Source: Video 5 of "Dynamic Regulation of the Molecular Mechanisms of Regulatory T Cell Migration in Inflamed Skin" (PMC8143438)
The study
The authors use multiphoton intravital microscopy of flank skin in living, anaesthetised Foxp3-GFP mice to test which integrins and signalling pathways affect Treg behaviour in the dermis, in resting skin and in skin inflamed by oxazolone contact sensitivity.

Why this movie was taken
It compares mice given an inhibitor of the PI3K subunit p110δ with controls, 24 h after oxazolone challenge. After a title card there are two side-by-side panels: left, vehicle (10% DMSO in saline); right, IC87114, a selective p110δ inhibitor. Treatment was injected intraperitoneally 2 h before imaging. Tregs are green (GFP); dermal collagen is blue (second harmonic generation); hair follicles are yellow. Multicoloured lines are Treg migration paths added by tracking software. Image stacks (2 µm z steps, 100-150 µm deep) were taken every 60 s; each sequence covers about 30 min. No clock is printed. Scale bar 40 µm.

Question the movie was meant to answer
Does blocking p110δ affect how Tregs behave in the inflamed dermis, and if so, how?

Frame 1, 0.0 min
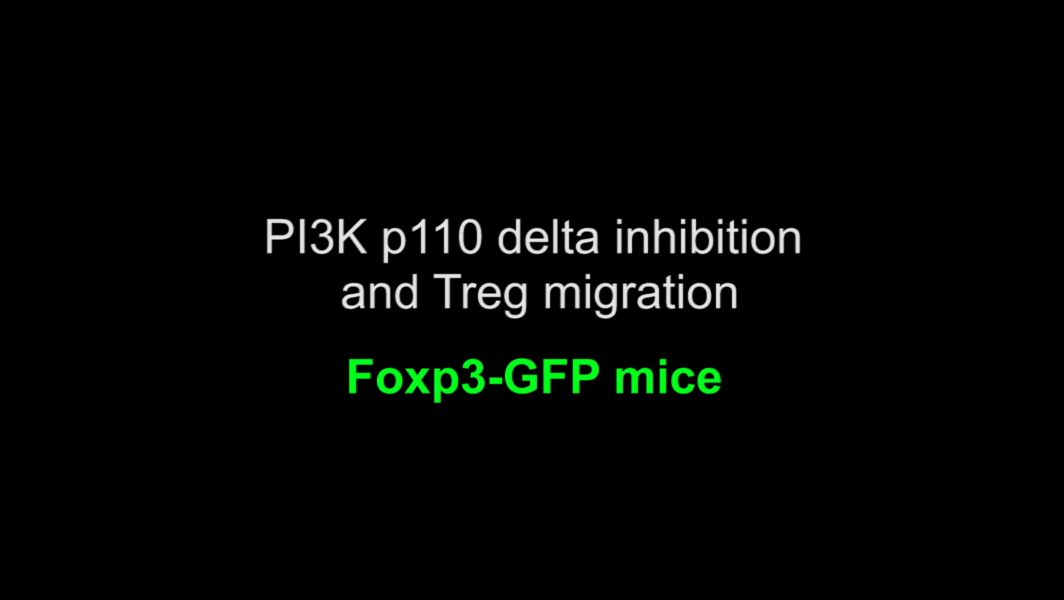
Some regulatory T cells patrol the dermis by crawling through its collagen mesh and around hair follicles, while others stay in one place; in either mode they can restrain effector T cells and antigen-presenting cells. In these mice GFP reports Foxp3 expression and so marks the Tregs, while second harmonic signal from fibrillar collagen shows the matrix they move through. Oxazolone challenge of sensitised skin brings on a T-cell-driven inflammation, and by 24 h the dermis should contain both resident and newly recruited Tregs, bathed in chemokines and antigen.

In leukocytes generally, p110δ is a catalytic subunit of class I PI3K that makes PIP3 at the plasma membrane downstream of antigen, costimulatory and cytokine receptors. PIP3 recruits Akt and activators of Rac, which can feed actin-driven protrusion. In naive T cells, chemokine-driven movement leans on the Rac activator DOCK2, with a smaller share from p110γ (PMC8458560), so an effect of IC87114 is not a foregone conclusion. With only 2 h of treatment, a change in crawling would more likely reflect acute signalling than altered Treg numbers or differentiation, though the drug reaches every p110δ-expressing leukocyte, so an indirect effect is possible.

This opening frame is only the title card, naming p110δ inhibition and Treg migration in Foxp3-GFP mice. No cells are visible yet, so the Tregs' starting state cannot be judged.

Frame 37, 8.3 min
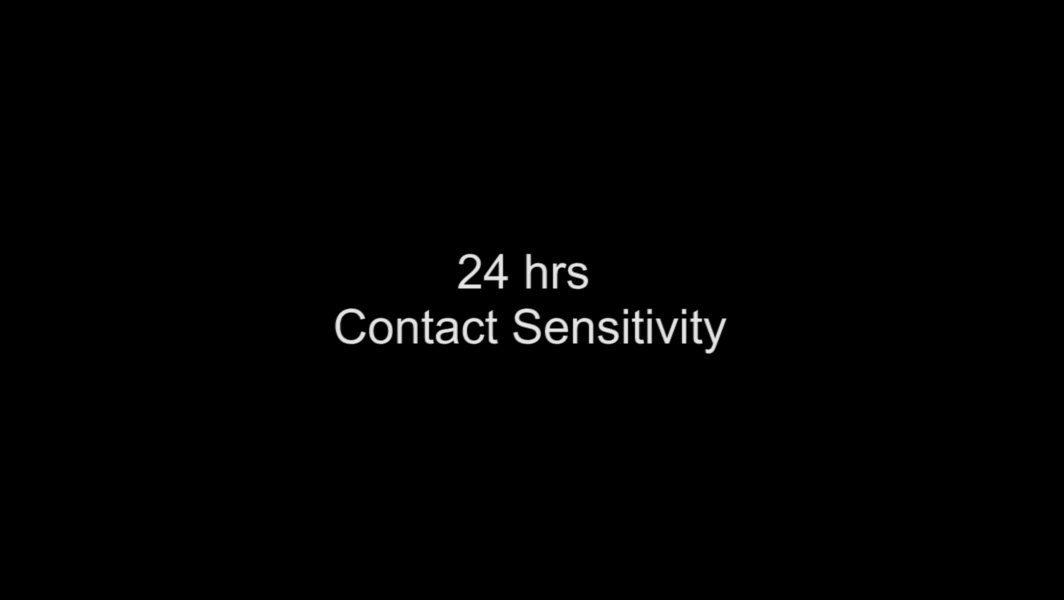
The Tregs are still out of view: this second title card only sets the stage, 24 h into the contact sensitivity response, so it says nothing about whether p110δ inhibition alters their behaviour. The 8.3 min label falls on a title card, so it should not be read as 8 min of Treg migration.

The stage matters because 24 h after challenge is when effector T cells and other leukocytes are typically active in the dermis. How much Tregs move at rest seems to vary: in resting ear skin they have been described as highly motile (PMC9564058), whereas in this study's companion movie of uninflamed flank skin the Tregs are few and nearly all hold position, and at 24 h after challenge many more are present and draw long paths. In flank skin 48 h after a first challenge, a mean of about 2.3 µm/min has been reported (PMC12206477). If the vehicle-treated Tregs include a motile population, p110δ blockade could reduce the fraction that moves, their speed or how far they travel, and these should be judged separately.

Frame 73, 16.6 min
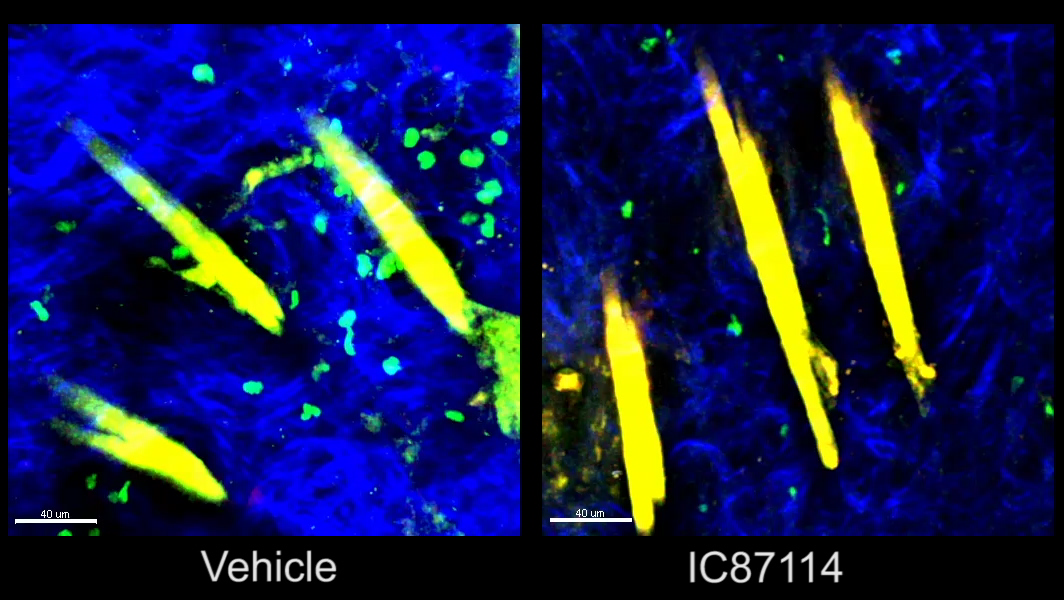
The Tregs now come into view, lying in the collagen mesh and around hair follicles of inflamed dermis in both mice. In the vehicle mouse they gather most densely beside one follicle. Follicles are a known Treg niche in mouse skin, so local chemokines or retention there could explain the cluster, though a single field cannot show which. Several vehicle Tregs are rounded, while others are elongated, bent or lobed, shapes that fit crawling or squeezing between fibres but do not prove it.

The IC87114 field holds far fewer Tregs, scattered and mostly small, with one thin, curved cell between two follicles. Two hours of p110δ blockade is probably too short to deplete them. Patchy Treg distribution or differences between mice are likelier, and different depth or display settings could also make cells look smaller. No migration paths are drawn yet, so any effect on motility remains untested.

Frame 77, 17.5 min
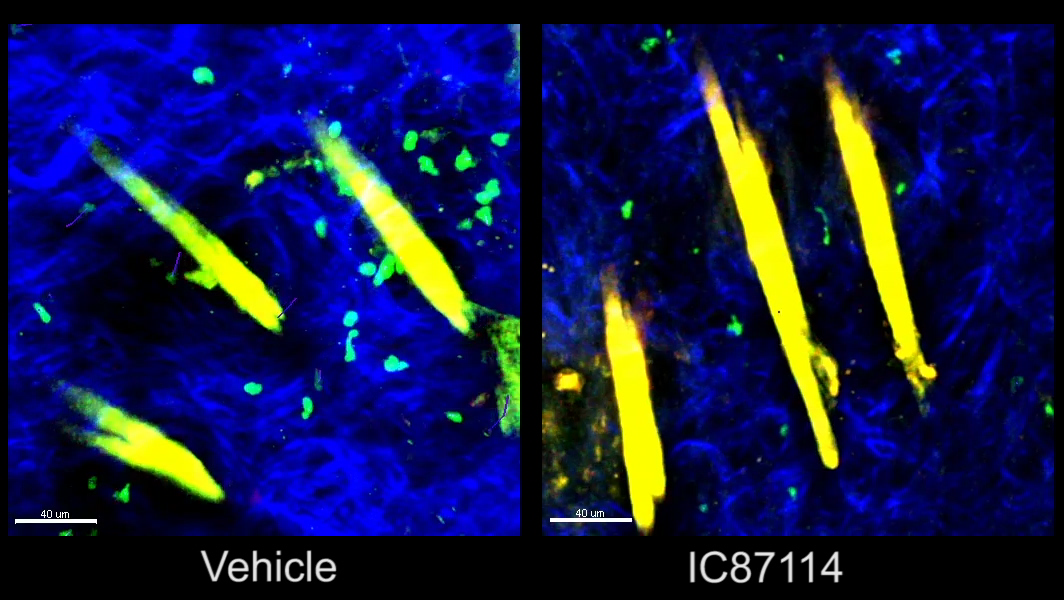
A subset of vehicle-treated Tregs is now crawling, while others remodel their shape without travelling far. The first short paths appear beside the follicles, near the gland-like tissue at one follicle base and within the collagen. One Treg moves about 12 µm to a follicle tip. Collagen around these cells stays in place to within about 1 µm, so this is not tissue drift. A lobed Treg becomes elongated and another, in the collagen between the follicles, pushes out a protrusion, which fits actin remodelling but may be probing rather than migration. Most Tregs clustered beside the follicle shift little, so motility is mixed, probably reflecting local differences in adhesion, antigen contact or chemokine.

In the IC87114 mouse, the few Tregs hold their positions, with at most slight reshaping. That is compatible with p110δ supporting crawling, but so few cells over a couple of steps cannot show it. Faint vehicle signals also fade, possibly through a small depth shift, so they are not evidence of Tregs leaving. The labels understate the tissue's own time: each new image is one 60 s stack, so this interval spans about 2 min and the Treg reaching the follicle tip crawls at roughly 6 µm/min.

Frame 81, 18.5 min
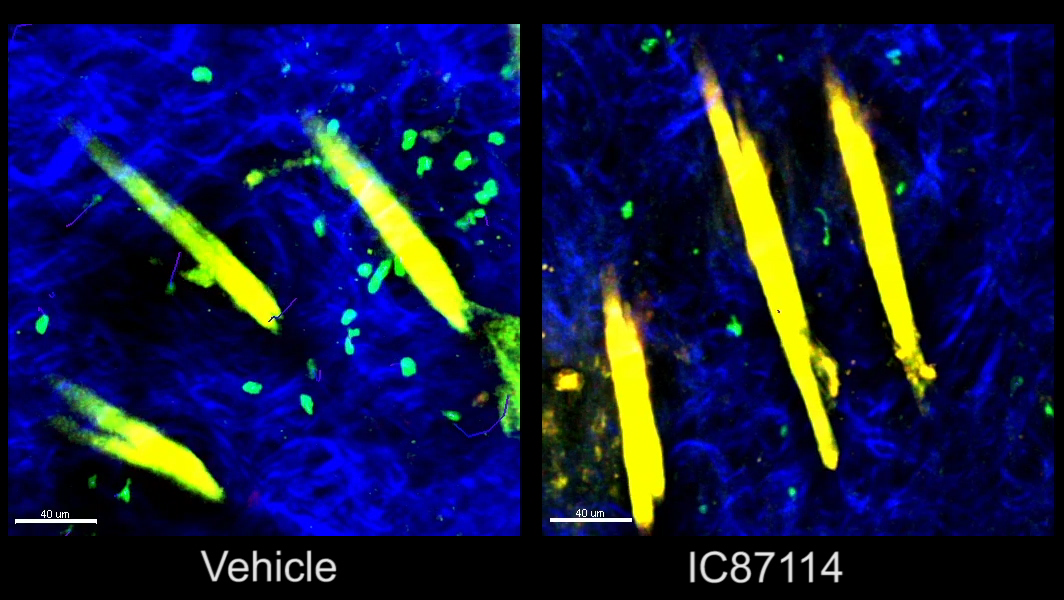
Vehicle-treated Tregs keep moving in a patchy way, some travelling while most neighbours stay put. The Treg in the collagen between the follicles that had just pushed out a protrusion rounds up and advances roughly 7 µm in about 2 min, against under 1 µm of drift in the surrounding tissue. This looks like a protrude-and-contract cycle, probably Rac-driven actin extension at the front with myosin contraction behind. Nearby, two Tregs lie stacked one above the other: the upper stays round and still, while the lower swings a lobe sideways with little progress, as if probing.

The path leaving the glandular tissue curves about 30 µm through the matrix, perhaps turning along fibres or a chemokine cue. Its owner is faint, and the path ends beside a Treg that was already there, so the link is uncertain. The path at the follicle tip now lengthens only slightly and kinks, suggesting slowing or local searching.

IC87114-treated Tregs remain almost fixed; the curved cell barely changes shape. This contrast increasingly fits impaired crawling, but the few, small cells may have been less motile before treatment.

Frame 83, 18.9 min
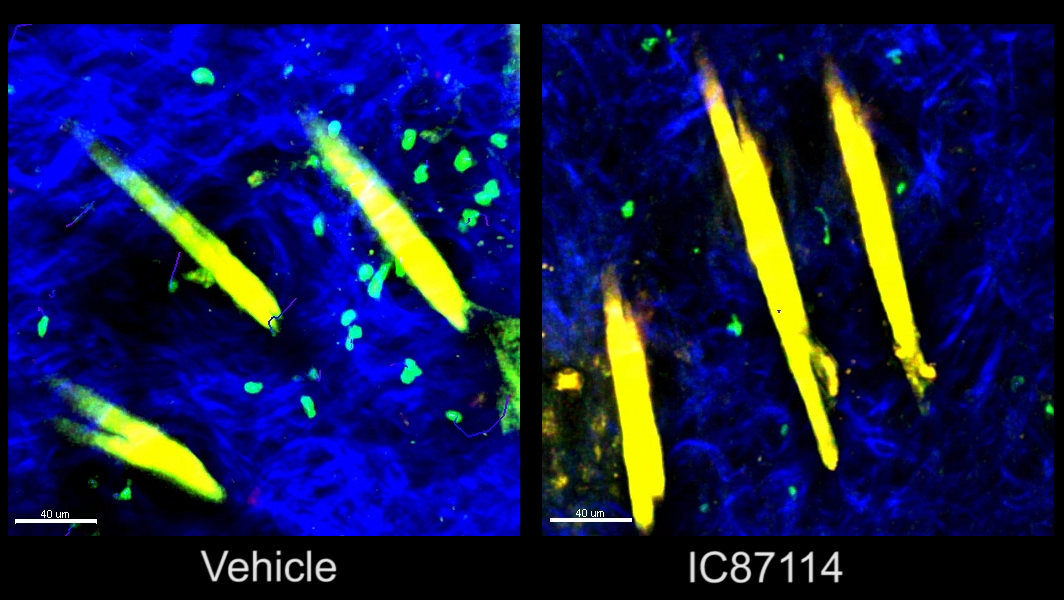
Vehicle-treated Tregs now spend more effort changing shape than travelling. The Treg in the collagen that rounded up last time pushes out several lobes while its centre shifts only about 2 µm, consistent with renewed actin-driven protrusion, perhaps sampling directions before one front dominates. In the lower Treg of the stacked pair, the bottom shrinks as the top swells into a sideways lobe, while the upper Treg does not move. Its mass is being shifted within a cell that stays put, which fits probing in place better than escape. The elongated Treg beside the follicle broadens at its lower end with little progress, and a tracked Treg in the dense cluster shifts a few micrometres.

At the follicle tip the path hooks back, supporting local searching. The curved path now ends on the near-stationary Treg beside it; that Treg has sat in the same spot since the tissue came into view, so it cannot have made the journey, and a fainter cell passing it is likelier.

IC87114-treated Tregs still hold position with little reshaping. If this is a drug effect, protrusion as well as translocation may be reduced, but the cells remain few and small.

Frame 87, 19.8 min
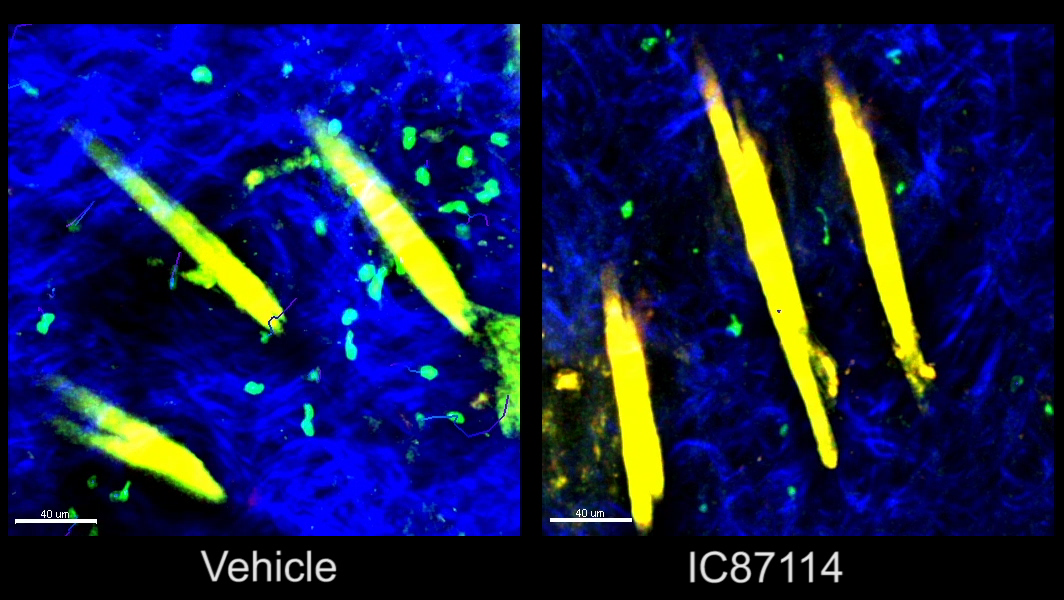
Vehicle-treated Tregs now turn shape change into displacement. The lobed Treg in the collagen stretches sideways, then rounds up about 9 µm further on, repeating the extend-then-contract cycle. Another Treg, below the stacked pair, stretches into an hourglass as its front pushes deeper into the collagen. In the cluster, an irregular Treg bends and elongates, moving roughly 8 µm toward the follicle; a fainter rounded body stays behind, probably a second, overlapping cell. Since most neighbours hold position, chemokine or contact cues probably act cell by cell, or the Tregs differ in responsiveness.

The curved path now continues about 17 µm past the near-stationary Treg and ends on a small, faint cell, so a separate, fast Treg is the likely traveller. In the stacked pair, the lower Treg's bottom end refills and its body lengthens downward, reversing its last shift without net travel.

IC87114-treated Tregs still do not travel; the curved cell keeps its outline and an oval one merely becomes plumper. This fits p110δ supporting crawling, although low baseline motility in these few cells remains possible.

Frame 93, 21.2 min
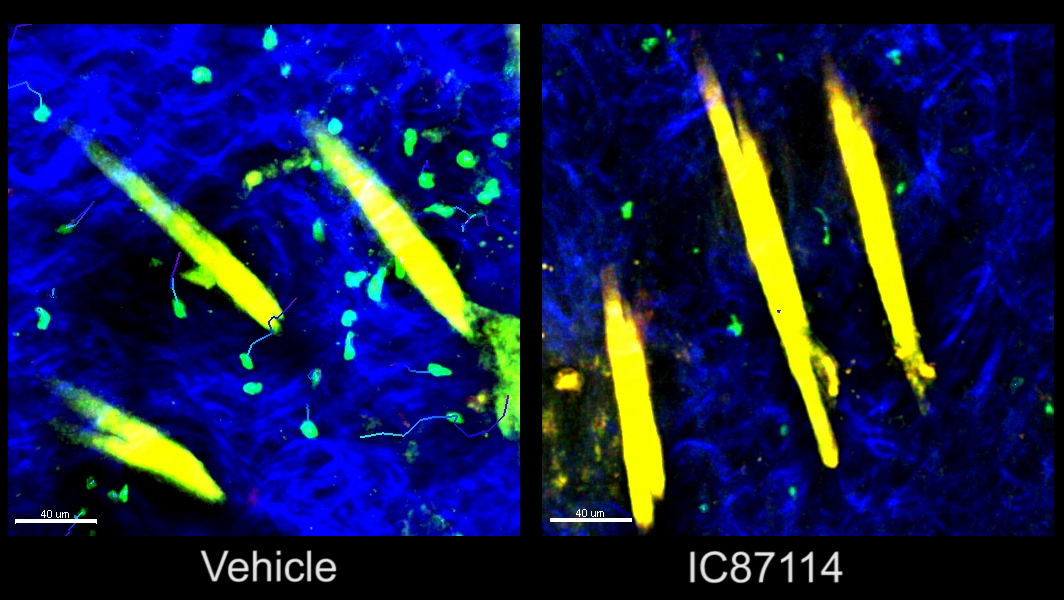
More vehicle-treated Tregs switch from probing to crawling. The Treg at the follicle tip, whose hooked path suggested local searching, leaves the follicle and covers about 14 µm through the adjacent dermis, then slows; the hook was probably a pause before a new front took over. The hourglass-shaped Treg below the stacked pair pulls its upper lobe into the lower one and rounds up. This looks like rear retraction, probably myosin-driven, completing the step it began when it stretched. The lobed Treg in the collagen advances about 5 µm and stretches again, while one beside the first follicle crawls about 13 µm along it, so the Tregs head in different directions, arguing for individual steering over a shared gradient. The stacked pair itself only reshapes. The curved path grows another 30 µm in about 3 min, but its owner is now too faint to verify; the bystander stays put.

IC87114-treated Tregs remain in place, and the curved cell at most flexes slightly. The widening contrast fits p110δ supporting crawling, though it comes from one field per treatment.

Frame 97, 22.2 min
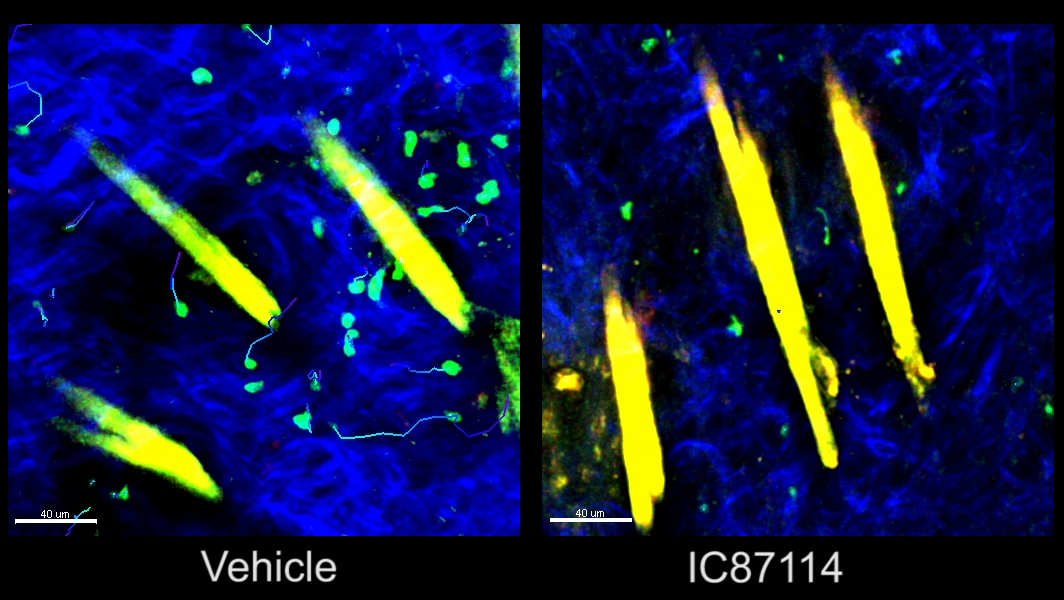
Vehicle-treated Tregs keep crawling but change course often, as expected if each cell keeps replacing its leading edge rather than following one tissue-wide gradient. A Treg well away from the cluster completes a U-turn, moving about 12 µm in 2 min. The Treg below the stacked pair, which had just rounded up, broadens into a triangle and backs up roughly 5 µm, probably as competing protrusions reassign its front. The lobed crawler from the collagen, now near the second follicle's base, gains about 6 µm and rounds up, another extend-then-contract step, while the Treg that left the other follicle's tip pauses.

The long curved path extends about 16 µm and bends toward the triangular Treg. A small cell reappears at its leading end, making a real, fast-moving Treg more likely, though earlier links remain uncertain. Several vehicle cells and the gland-like tissue dim together, which suggests a depth shift rather than departure.

IC87114-treated Tregs still neither travel nor clearly reshape over this interval, including the curved cell. Persistent inactivity strengthens the case for impaired motility, but not for which cell type the inhibitor acts on.

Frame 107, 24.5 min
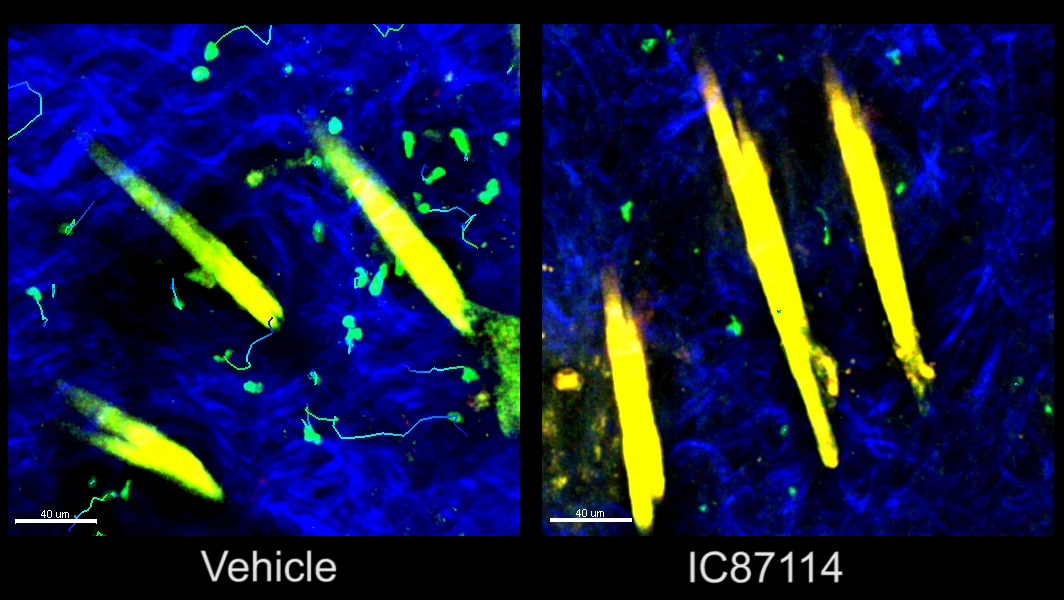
Vehicle-treated Tregs keep steering independently, pausing, turning and setting off again. The Treg that had paused after leaving the follicle tip turns sharply and travels roughly 13 µm sideways, thinning and branching as it goes, so its pause probably ended when a new actin-rich front took over. Near the second follicle's base, the crawler from the collagen advances about 9 µm. Another Treg enters from beyond the field and stops close to a stationary round one, perhaps a brief contact or merely proximity, while the U-turning Treg appears to crawl out of view. Much of the follicle cluster instead reshapes in place, as expected if local adhesion or contacts hold those cells.

The long curved path reaches the upper edge of the triangular Treg, which stays below it. A small, faint cell shows beside that Treg partway through, so the fast cell is probably skirting it, although tracking may still have joined different Tregs.

IC87114-treated Tregs still do not travel, and the curved cell only flickers in brightness. One oval Treg, however, draws out into a taper without leaving its place, so slow reshaping survives the inhibitor. The contrast in travel persists without identifying which p110δ-expressing cells mediate it.

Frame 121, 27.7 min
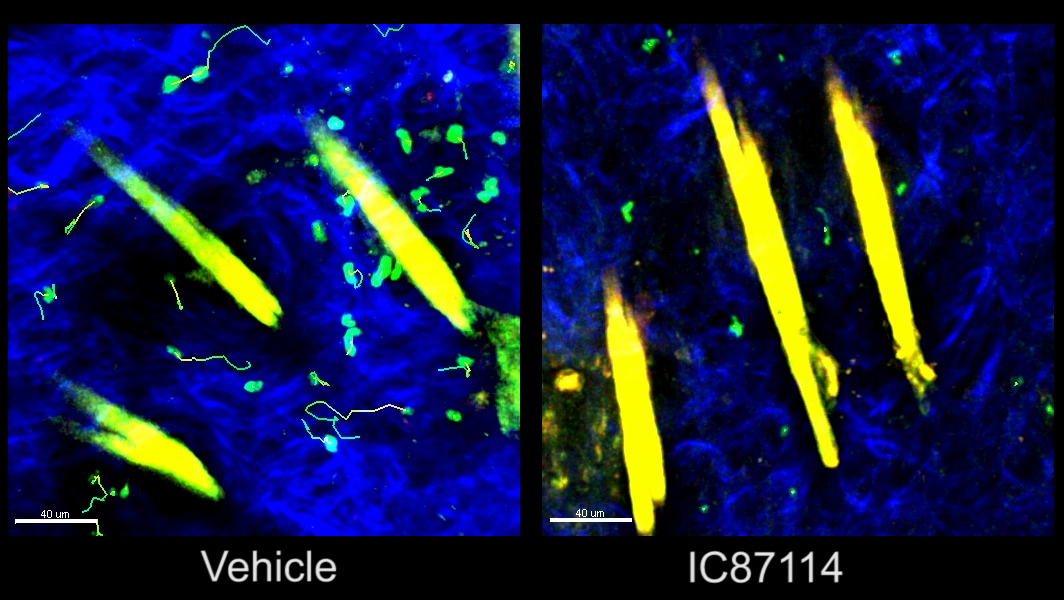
Some vehicle-treated Tregs now crawl persistently, while others reverse. The Treg that turned away from the follicle tip keeps going and covers about 25 µm more in 7 min, whereas an elongated Treg beyond that follicle doubles back roughly 20 µm and one beside the follicle retraces about 14 µm, as if front and rear had swapped. The Treg that stopped beside a round neighbour touches it, then apparently slips past, so any contact lasted only a few minutes. The Treg below the stacked pair advances about 10 µm.

The long path loops near that Treg and runs back about 50 µm, led by a small cell. That supports one fast Treg passing by, though faint stretches still leave the links uncertain. The stacked pair parts and touches again as the lower Treg's mass moves down and up, while the upper one holds still.

IC87114-treated Tregs stay put. Several carry tiny paths that go nowhere, the curved cell among them, and the tapering oval Treg bends into a boomerang with its centre shifting only about 1 µm. Translocation is missing here more clearly than shape change, consistent with impaired crawling, but low baseline motility remains possible.

